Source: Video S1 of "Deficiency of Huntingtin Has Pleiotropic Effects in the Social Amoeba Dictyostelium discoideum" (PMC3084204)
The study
The authors disrupt hd, the Dictyostelium counterpart of the human Huntington's disease gene, and compare the mutant with its parent strain as single cells and during multicellular development. One set of tests changes the osmolarity of the surrounding liquid.

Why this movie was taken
It is the wild-type (AX3) control for the hypoosmotic test; a companion movie shows the mutant. Cells were grown attached to culture dishes in HL-5 medium, which was then replaced with water. The single panel is greyscale transmitted light (the caption says brightfield), with no fluorescent marker. Filming began after 2 hours in water, with one image every 20 s. The caption gives 1 hour of filming, but the file has 118 frames, about 39 min at that interval, so the exact end time is uncertain. The caption's 50 msec "frame rate" is probably the playback time per frame. No clock or scale bar is visible in the two frames seen.

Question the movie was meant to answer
How do wild-type cells look and behave during prolonged exposure to water, in shape, size, internal appearance, movement and attachment?

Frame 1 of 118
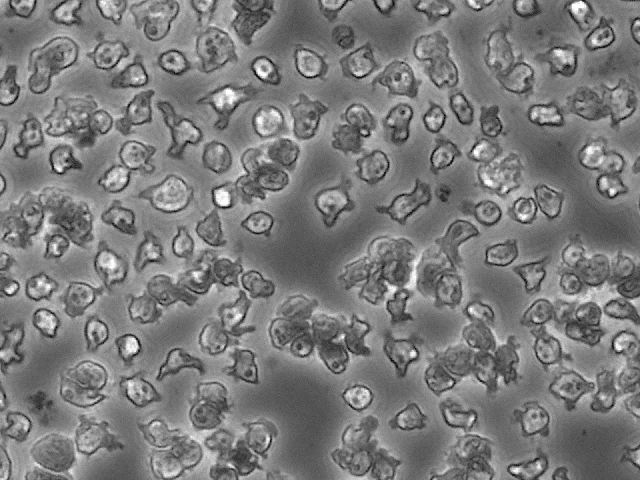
These are AX3 *Dictyostelium* amoebae, wall-less soil cells that in pure water face a steady osmotic inflow across a bare plasma membrane. From other work, their main defence is the contractile vacuole, a network of bladders and tubules that collects water, swells, docks at the plasma membrane and expels its contents every minute or so. The actin-myosin cortex holds the cell's shape and drives pseudopods, while adhesion to the dish gives those pseudopods traction. The movie asks whether wild-type cells can keep all this working during prolonged exposure, as the baseline for the *hd* mutant.

After two hours in water, most cells appear to be coping. Many are angular, tapered or drawn out into pointed projections, which takes an organised cortex and probably attachment; passively swollen cells would be smooth spheres. A minority are rounded and bright, probably loosely attached, dividing or stressed. Several are much larger than their neighbours, possibly multinucleate or flattened rather than swollen. Round inclusions inside many cells could be nuclei, contractile vacuoles or endosomes; only cyclic filling and emptying would identify the vacuole. Cells also sit in clumps, whether through cohesion or crowding. One frame cannot show movement, so active crawling remains to be tested.

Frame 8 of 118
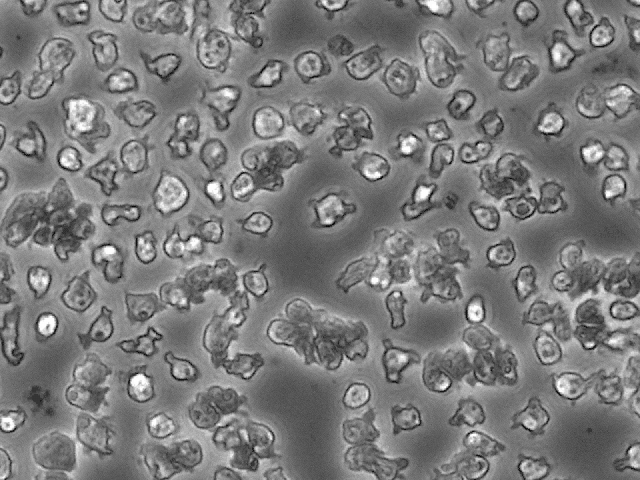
The wild-type cells are actively remodelling, so their motility machinery still works after more than two hours in water. Over about 140 s many extend and withdraw projections from one image to the next. A long, branched cell in the upper left draws in its arms and becomes compact, while a large neighbour loses its pointed tail. Such reversals suggest local actin assembly alternating with myosin-driven retraction, which passive swelling would not produce. Many cells shift only about a body length or less, so this is more probing than sustained travel.

One cell also appears to pump water. In a round, isolated cell below the central clumps, a dark inclusion deepens over about 100 s, then vanishes between two images while the cell's outline hardly changes and a second, fainter inclusion stays. That is how a contractile vacuole filling and discharging should look; in other work single vacuoles of wild-type cells in water lasted about 100 to 120 s (PMC7262877). Without a vacuole marker it remains probable.

In the upper left, a broad, grey mass becomes a compact, bright body over a grey margin, through contraction or overlapping cells. The clump below it becomes denser and sends out a projection, so its members are moving against one another.

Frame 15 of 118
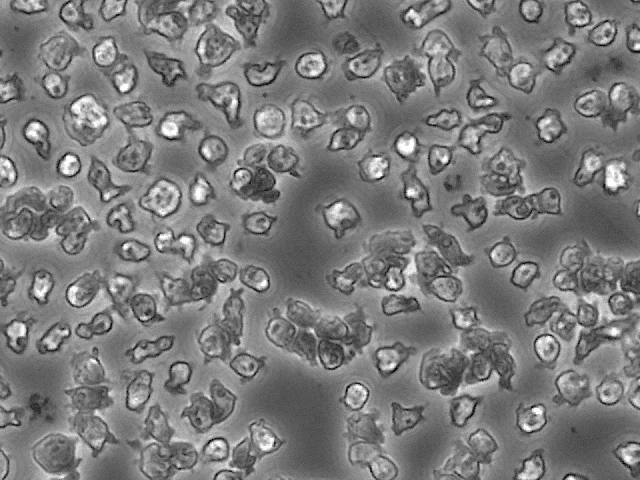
The wild-type cells keep switching between compact and spread states, so their cortex is still generating and releasing tension in water. Two round, bright cells, one beside the clump at lower right and one near the left edge, become angular or elongated within about 140 s, while other cells round up. Such reversals make lasting osmotic damage an unlikely explanation for rounding.

Cell contacts are changing too. The left-hand clump withdraws its upper peak early, then loosens until individual members stand out, suggesting cohesion that its cells can pull against. Near the upper left a long, two-lobed body resolves into two neighbouring cells, and a large one at upper centre-right gains a waist. Overlapping cells sliding apart or late division could explain either. The bright body in the upper left keeps a grey margin, as two overlapping cells would.

A second probable vacuole discharge shows in a bright, newly rounded cell above the central clumps: a sharp dark spot, visible for about a minute, is lost within one or two images while the cell stays round. The large, granular cell near the left-hand clump stays put without obvious net swelling, and its inclusions shift without a clear cycle.

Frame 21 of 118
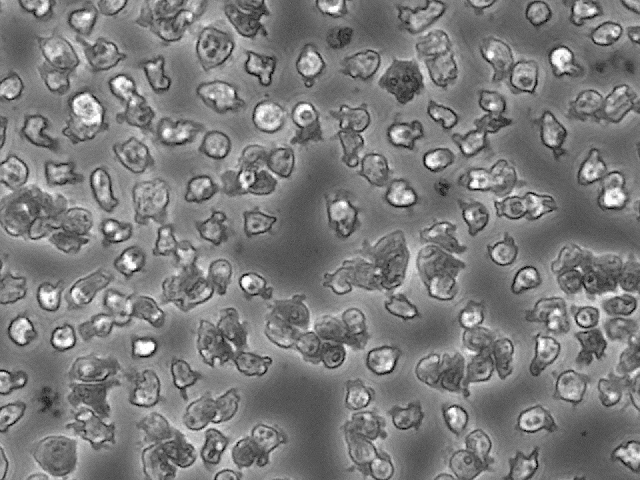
The AX3 cells go on trading spread for compact shapes within a minute or two, so water entry has not locked the cortex in either state. Left of centre, a bright, rounded cell flattens into a broad, pale, granular one over roughly a minute. Below it, a dumbbell-shaped cell pulls into a small, bright body. Near the top, a dark, spiky cell becomes a flat polygon. These opposite changes fit local shifts between adhesion with actin-driven spreading and myosin-driven contraction; cell thickness probably sets much of the brightness.

The central clump opens into two groups joined by a narrow neck, while cells in neighbouring clumps slide and reshape, again suggesting adhesion weak enough for crawling cells to rearrange.

Several dark inclusions stay recognisable in the large oval cell near the top. Their persistence favours nuclei or long-lived compartments over rapidly emptying vacuoles, but does not exclude refilling between images. By contrast, the round, isolated cell below the central clumps again builds up a dark inclusion, which fades over about a minute: probably another turn of its vacuole cycle, though less abrupt than its first. No general swelling or lysis is visible.

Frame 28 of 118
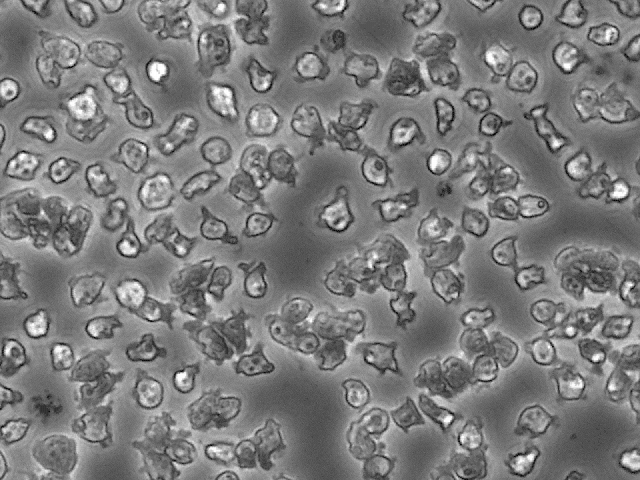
The AX3 cells still switch between rounded and spread shapes, and individual cells can now be followed through both directions. The broad, granular cell left of centre, which flattened earlier, pulls in its ragged margin over about 100 s and becomes smooth and round. Lower down, a small, bright cell does the opposite, spreading into a dark, branched form within about 80 s. A nearby cell rounds up, then sends out a pointed process about a minute later. This reversibility suggests local changes in cortical tension, actin-driven protrusion and adhesion rather than progressive water loading, though brief volume changes remain possible.

The left-hand clump opens gaps between its members but stays together. In the upper right, one cell stretches into a thin-waisted bar with flared ends; opposing traction or late division could explain it. The large, round cell at lower left barely changes in outline, showing that activity varies between cells. In the round, isolated cell below the central clumps a dark inclusion comes and goes within about 80 to 100 s beneath a new, thin lobe, probably a further vacuole cycle. No general swelling or lysis is evident.

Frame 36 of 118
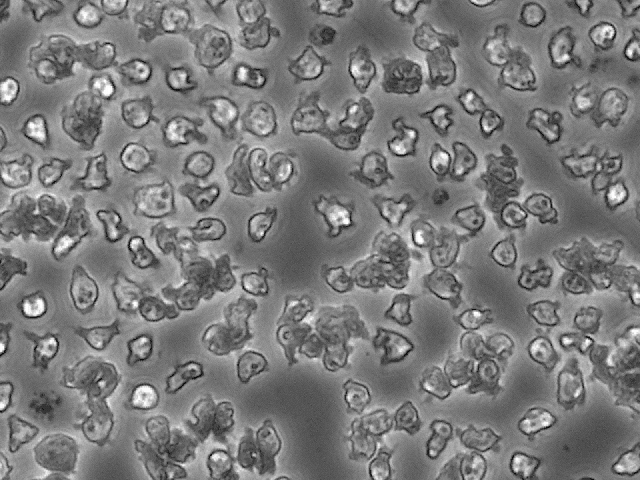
The AX3 cells continue to cycle between tension and spreading. The broad, granular cell left of centre stays round for most of this interval, then flattens into a squared, paler form within about 40 s. One dark inclusion appears in it between two images as flattening begins, too suddenly for slow exposure alone; a filling vacuole or a nucleus coming into view would fit. Having now spread, rounded and spread again, the cell argues against progressive swelling and for a cortex that repeatedly tightens and relaxes. A round, bright cell near the upper left also becomes angular within about a minute.

In the upper left, the bright body moves off the granular mass beneath it and ends as a separate round cell, so overlap is the better reading there. The thin-waisted bar in the upper right shortens into one compact, lobed cell, favouring opposing traction over late division.

At the left-hand clump, an elongated member pulls toward its edge while the rest pack together. Early on, a paired dark inclusion in the isolated central cell disappears between images, but the cell reshapes at the same time, so discharge is only suggested. No lysis is visible.

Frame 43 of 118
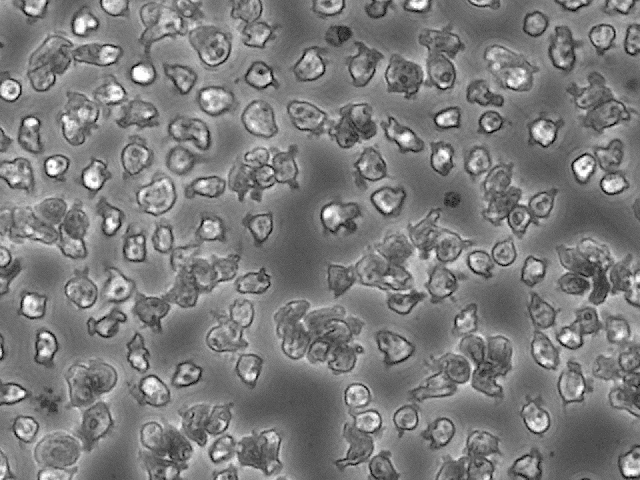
The AX3 cells keep redistributing cortical tension and adhesion, with opposite changes side by side. The broad, granular cell left of centre stays squared for about 80 s, then rounds again within about a minute, its third contraction so far. A teardrop-shaped cell below it draws in its tip over roughly 100 s, while a round neighbour above becomes spiky, dark and flat. Myosin-driven retraction and actin-driven spreading remain the likeliest engines; the large lower-left cell still barely changes.

The sharper of the granular cell's two dark inclusions, visible for about two minutes, fades within about 40 s while the cell is still squared, so thickening does not easily hide it. Its lifetime matches that of contractile vacuoles in watered wild-type cells elsewhere (about 100 to 120 s, PMC7262877), and discharge is the likeliest reading. The other inclusion dims more slowly and could be a nucleus or endosome.

At the left-hand clump, the elongated member resolves into two touching bodies, probably a pair of cells. The dark, granular mass near the upper left breaks up into brighter lobes, perhaps several overlapping cells rounding up. No general swelling or lysis appears.

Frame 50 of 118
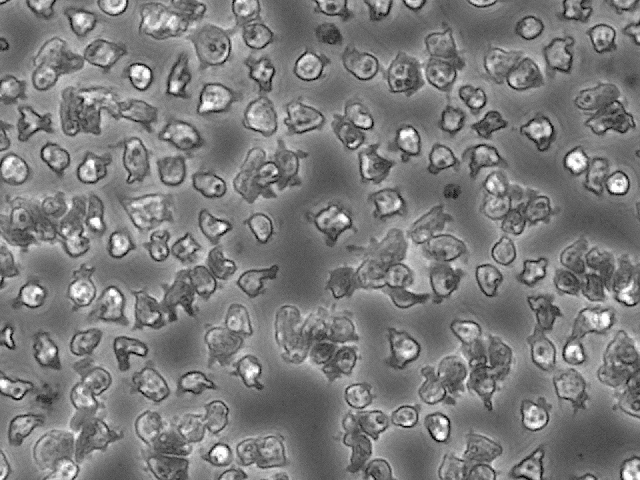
The AX3 cells are still cycling between contraction and spreading. The broad, granular cell left of centre turns from round to triangular within about 80 s, then to a pale, squared sheet with concave edges, as if it were pulling between anchored corners. Its alternation since early in the movie is roughly one round trip per 5 minutes. That is slower than the 100 to 120 s for which single contractile vacuoles last in water (PMC7262877), so adhesion and actomyosin tension explain it better than water filling and expulsion. Nearby, a round, grey cell becomes squared while an angular cell at the left edge rounds up.

Near the upper left, a bright cell moves between the granular mass and an elongated neighbour, and a thin, ragged bridge then joins them; a cell stretched between two contacts is likely, though overlap blurs the borders. A round cell below the left-hand clump raises a forked projection that then shortens to a knob, fitting local actin protrusion.

In the upper right, one large body resolves into two touching cells, by separation of overlapping cells or late division. No vacuole could be followed to discharge here, and no lysis is visible.

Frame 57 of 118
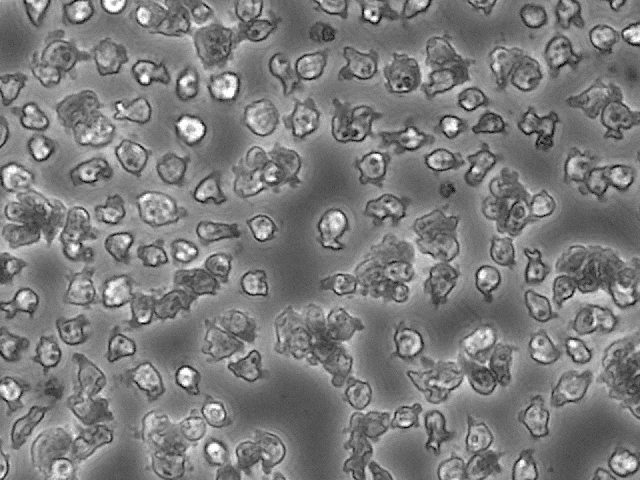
The AX3 cells keep pulling against one another and the dish, and contacts now break cleanly. In the upper left, the ragged bridge thins and parts within about 100 s: its bright portion gathers back onto the granular mass, while the neighbour is left as a separate, flared cell with a small knob facing the break. This fits a stretched adhesion giving way to contractile pull. A slender member at the edge of the left-hand clump also comes free within about 40 s, then rounds and turns angular, so clump membership is reversible.

The broad, granular cell holds its corners for about 40 s, then draws most of them in and becomes oval, keeping a thin, ragged flap on one side; contraction is therefore local even within one cell. Nearby, a cell pushes out a dark, blunt lobe that lengthens into a tapered process within about 20 s, probably an actin-filled or bleb-like protrusion. The large oval cell near the top becomes squared and spiky while its inclusions remain, so swelling has not paralysed it. No vacuole could be followed to discharge in this interval.

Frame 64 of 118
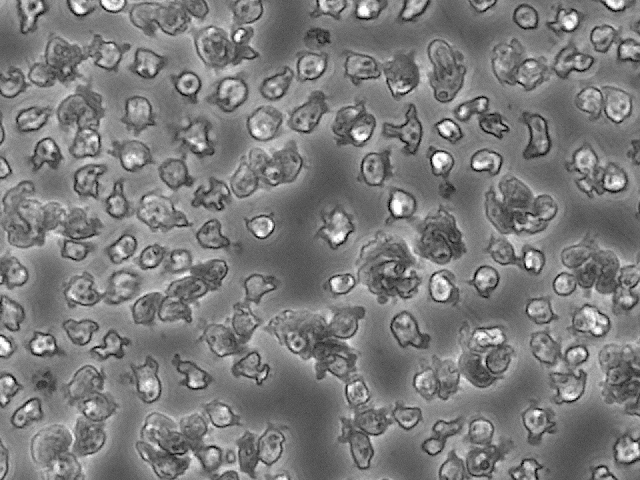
The AX3 cells are still turning over protrusions and regulating cortical tension one cell at a time. An isolated cell at the centre, smooth and round with a basal knob, narrows at the middle and then becomes ragged and spiky over about 140 s, so this remodelling does not need neighbours. To its right, a dark, horned cell first forks and then draws both limbs into a bright, compact body. A four-armed cell in the upper right loses its arms and becomes a smooth bar.

A teardrop-shaped member rounds up and separates beside the right-hand clump, while the central clump tightens into a rounded mass; cohesion remains reversible.

The broad, granular cell puts out only a dark, tapered corner instead of its concave sheet, so the rhythm I proposed is loose at best. Below the right-hand clump, a cell carries a dark inclusion for about two minutes while it rounds up; the inclusion then vanishes between two images with little change in outline. A contractile vacuole discharging is likely. No general swelling is visible.

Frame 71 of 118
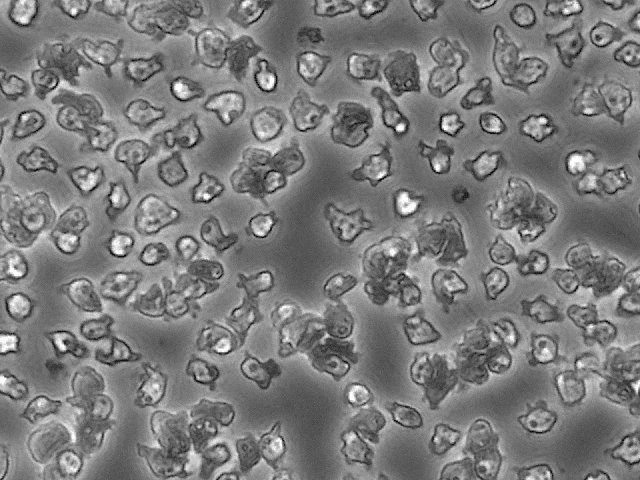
The AX3 cells are still turning contraction into spreading and back, well past two hours in water. The isolated central cell, ragged before, flattens within about 100 s into a three-cornered sheet with concave sides and visible inclusions, as if its cortex pulls between adhesion sites, again without neighbours. The smooth bar in the upper right shortens within about 60 s into a bright, lobed body. Beside it, a rounded cell raises a dark lobe that broadens into a forked projection, probably driven by actin assembly.

Below the right-hand clump, a round cell opens a notch flanked by two lobes, perhaps paired pseudopods or a macropinocytic cup; no uptake is visible. The central clump loosens, with members standing out at its lower edge, reversing its earlier tightening.

Near the top, an elongated body gains a deep waist late in the interval; overlapping cells or late division could explain it. Near the left edge, a round cell loses a dark inclusion between two images after showing it for about 80 s, its footprint steady within a few per cent, which fits vacuole discharge. No general swelling appears.

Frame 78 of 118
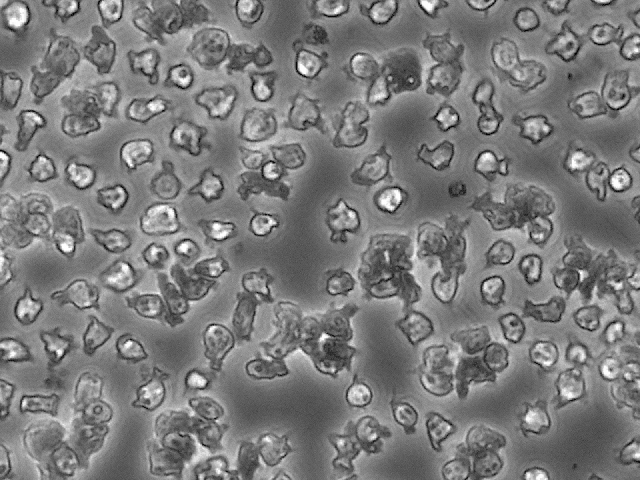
The AX3 cells keep coupling and uncoupling protrusion from contraction, and even spread cells pull back. The isolated central cell loses its concave sheet over about 100 s and becomes compact and spiky with a basal knob. The broad, granular cell left of centre draws in its tapered corner and turns squared and brighter, a slower contraction than before. Just below it, a small round cell opens within 20 s into a horseshoe, holds that form for about 100 s, then becomes round again within 20 s. A macropinocytic cup is possible, but so is a folded cell edge; a vacuole discharge would not be expected to leave this outline.

In the upper right, two separate cells become a dumbbell after one extends to its neighbour over about 40 s, so a waist alone is poor evidence for division. In the left-hand clump, members lengthen and slide alongside each other. The dark mass near the top becomes more uniformly dark; flattening or damage could explain this, but I see no clear lysis.

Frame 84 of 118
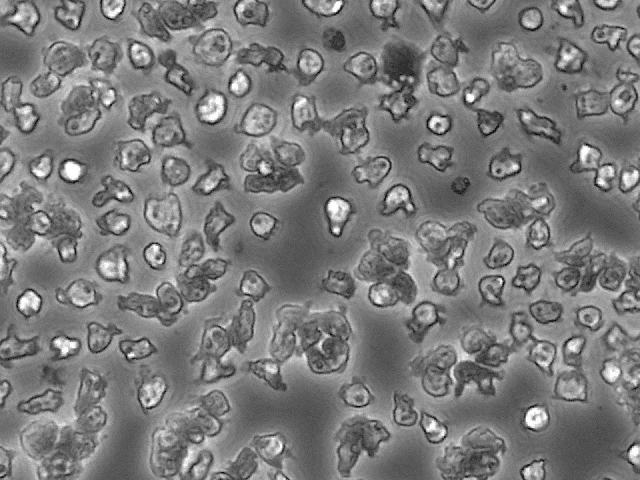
The AX3 cells still tighten and relax independently, and the broad, granular cell left of centre now reverses again. Over about 80 s it spreads from a bright, squared body into a paler, larger-outlined form, then tapers at its lower end. Flattening explains this better than water gain, because its neighbours change in the opposite sense: two angular cells above it become smooth, bright and round within about 60 s, and one below the clump's level branches. Local actomyosin tension and adhesion therefore probably govern shape more than the shared osmotic load.

The isolated central cell withdraws its spikes within about 60 s and becomes a smooth pear, keeping its basal knob, perhaps an attachment point. Its round neighbour raises two leg-like lobes late on.

In the upper right, the dumbbell parts into two cells, supporting transient contact over division. A notched cell above the granular one slowly fills in; a macropinocytic cup or folded edge could do this. The dark mass near the top darkens further into a soft-edged dome with small pale vesicles at its base, while a small cell reshapes beneath it. The companion hd mutant's swollen spheres are also smooth and dark, so local swelling, loss of focus and damage all remain possible. No vacuole discharge could be followed.

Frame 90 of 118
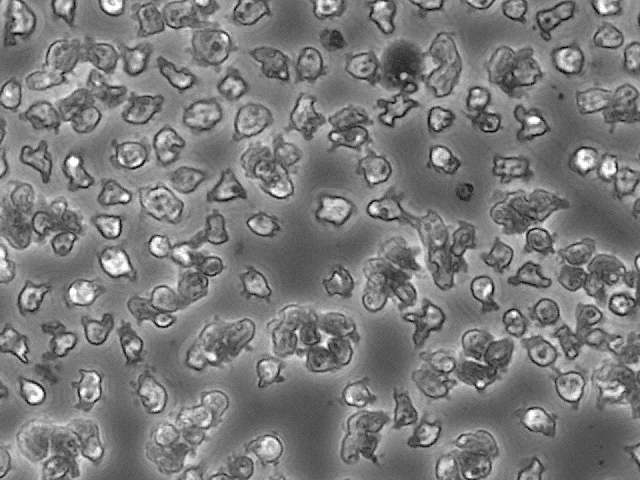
The AX3 cells mostly shift from tension towards spreading in this interval, still out of step with one another. The isolated central cell stays a smooth pear for about a minute, then absorbs its basal knob and opens into a broad polygon within about 40 s, so the knob was not a permanent attachment point. A round, bright cell to its upper left flattens within about 20 s into a pale, angular form. Near the left edge, another pushes out a dark, tapered lobe while its body stays bright, so contraction and protrusion probably coexist in one cell.

The broad, granular cell stays spread throughout, its corners rounding off and its dark inclusions becoming clearer, which further weakens the idea of a fixed rhythm.

Contacts also form: the cell with leg-like lobes flattens, then trails a process to the neighbouring clump. Beside the dark mass, two cells become one elongated outline; overlap is likelier than fusion. No vacuole could be followed to discharge, and no general swelling appears.

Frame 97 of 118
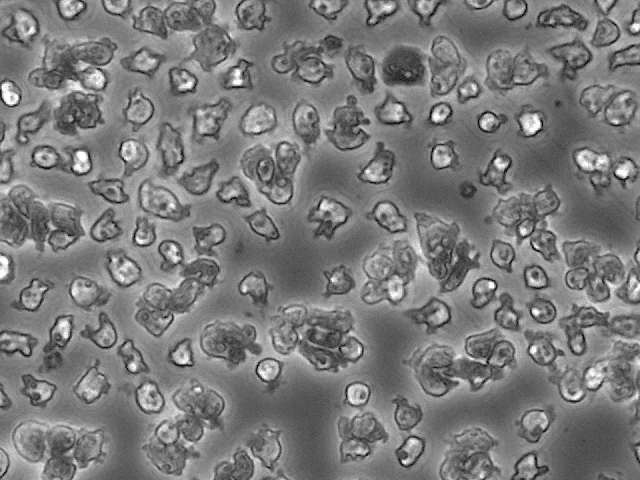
The AX3 cells are now polarising as well as spreading. The broad, granular cell left of centre lengthens over about a minute, then extends a dark lobe from one end that persists to the end of the interval, as local actin assembly would produce; uniform water gain should round it instead. A neighbour above becomes bright and round within about 40 s, raises a spike, then stretches into a ragged, elongated form. The isolated central cell narrows and sends a dark, forked process from its lower side.

Contacts remain temporary. The process trailed to the right-hand clump detaches within about 60 s, and its owner becomes a smooth oval. Two touching bright cells left of centre become angular, then part. In the upper left, several cells pack into a compact, dark mass, so cohesion and separation occur together. Beside the dark body near the top, the elongated outline again shows two compartments, supporting overlap over fusion. That body becomes smaller and squarer; whether it is a damaged cell is unclear. The round, isolated cell below the central clumps holds one dark inclusion throughout, a slowly filling vacuole or a nucleus; no discharge is seen.

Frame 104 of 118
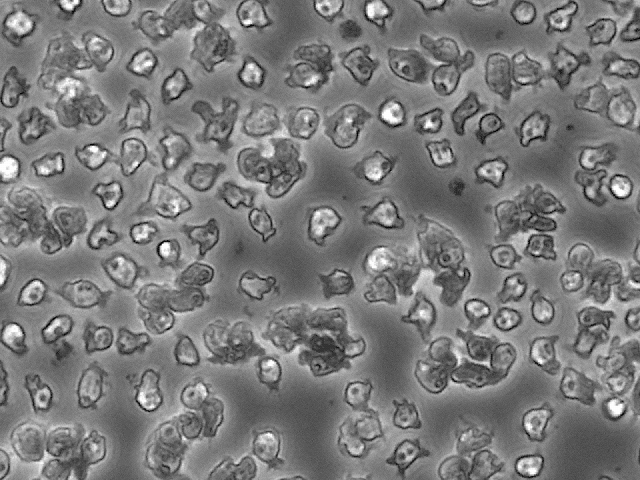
The AX3 cells still couple protrusion to body displacement. At the right-hand clump, a member sends out a thin, dark process within about 20–40 s; as the bright body at its base disappears, the process thickens into a rounded sausage, then a shorter oval. Actin-driven extension followed by cytoplasm flowing in is likely, though overlap hides the borders. Above it, an elongated cell extends a forked arm and draws it back into a compact, three-cornered body by the end. The isolated central cell also absorbs its forked process and becomes smooth, while the broad, granular cell pulls into a broad triangle.

The dark body near the top turns grey over about 100 s, regains a sharp rim and becomes a tapered cell with a visible inclusion. Recovery in place makes lasting damage unlikely; a reversible change in thickness, volume or focus is likelier. Beside the central clump, a dark member pulls away until a gap opens, with only a narrow connection left. Inclusions shift inside several cells, but none can be followed cleanly to discharge, and no general swelling appears.

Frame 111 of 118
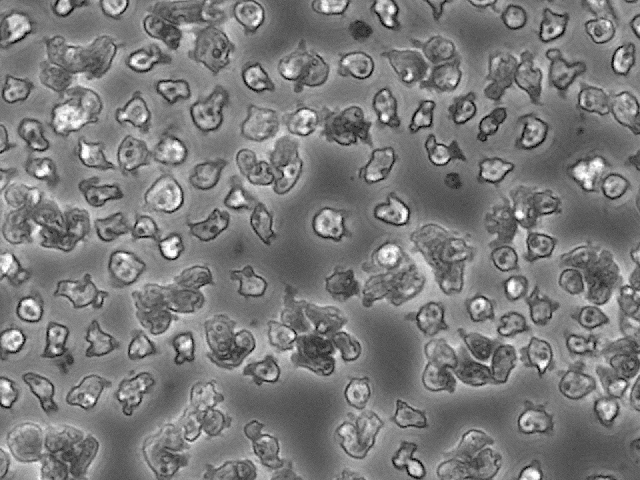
The AX3 cells keep alternating contraction and spreading, with no sign that prolonged water exposure is pushing them all toward swelling. The broad, granular cell left of centre draws in its corners over about 60 s and becomes bright and smoothly round. Above it, a smaller cell first tightens into a brilliant sphere, then grows a tail and flattens into a paler, angular form within about 80 s. Such opposite transitions in the same water again favour local actomyosin tension and adhesion.

In the upper centre, a large, smooth cell becomes dark and ragged within about 40 s; rapid spreading with ruffling is likely, but overlap or injury remains possible. A two-armed cell to its left withdraws into a smoother, single-horned body.

Contacts remain reversible: the upper-central clump opens a wide gap, while two cells left of centre touch through a thin link. In the upper left, a bright body and its dark companions pack within one rounded outline, probably by crawling over each other. No vacuole could be followed to discharge here.

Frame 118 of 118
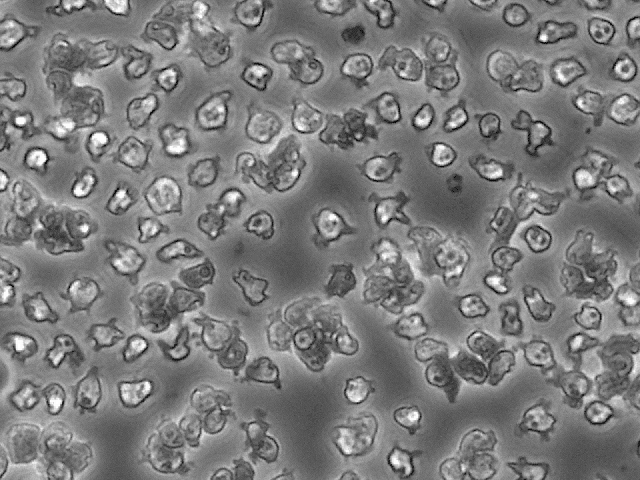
The AX3 cells end the recording still contracting, spreading and exchanging contacts, so prolonged exposure to water has not stalled their cortex. The thin link between the two cells left of centre lengthens for about a minute and then breaks; one keeps a short tail while the other stretches and flattens, as expected when contractile pull overcomes a weak adhesion. Nearby, an elongated cell tightens into a bright oval over about 80 s, while a round one becomes angular and then ragged. The isolated central cell raises a point on one side.

The bright body at the upper left shifts to the edge of its dark companions, so that packing was temporary. The ragged, dark cell in the upper centre stays dark but keeps changing its lobes and puts out and withdraws a thin process, so active ruffling is likelier than death, though injury is not excluded.

A ring-shaped inclusion is clear in a dark cell beside the left-centre clump for about 40 s; a vacuole or a nucleus exposed by flattening would fit. Throughout, shape and attachment fit effective osmoregulation, and a few cells lost dark inclusions abruptly, as vacuole discharge would do. Long-distance migration was not seen in the isolated cells: the central one ended within about one body length of its starting place.

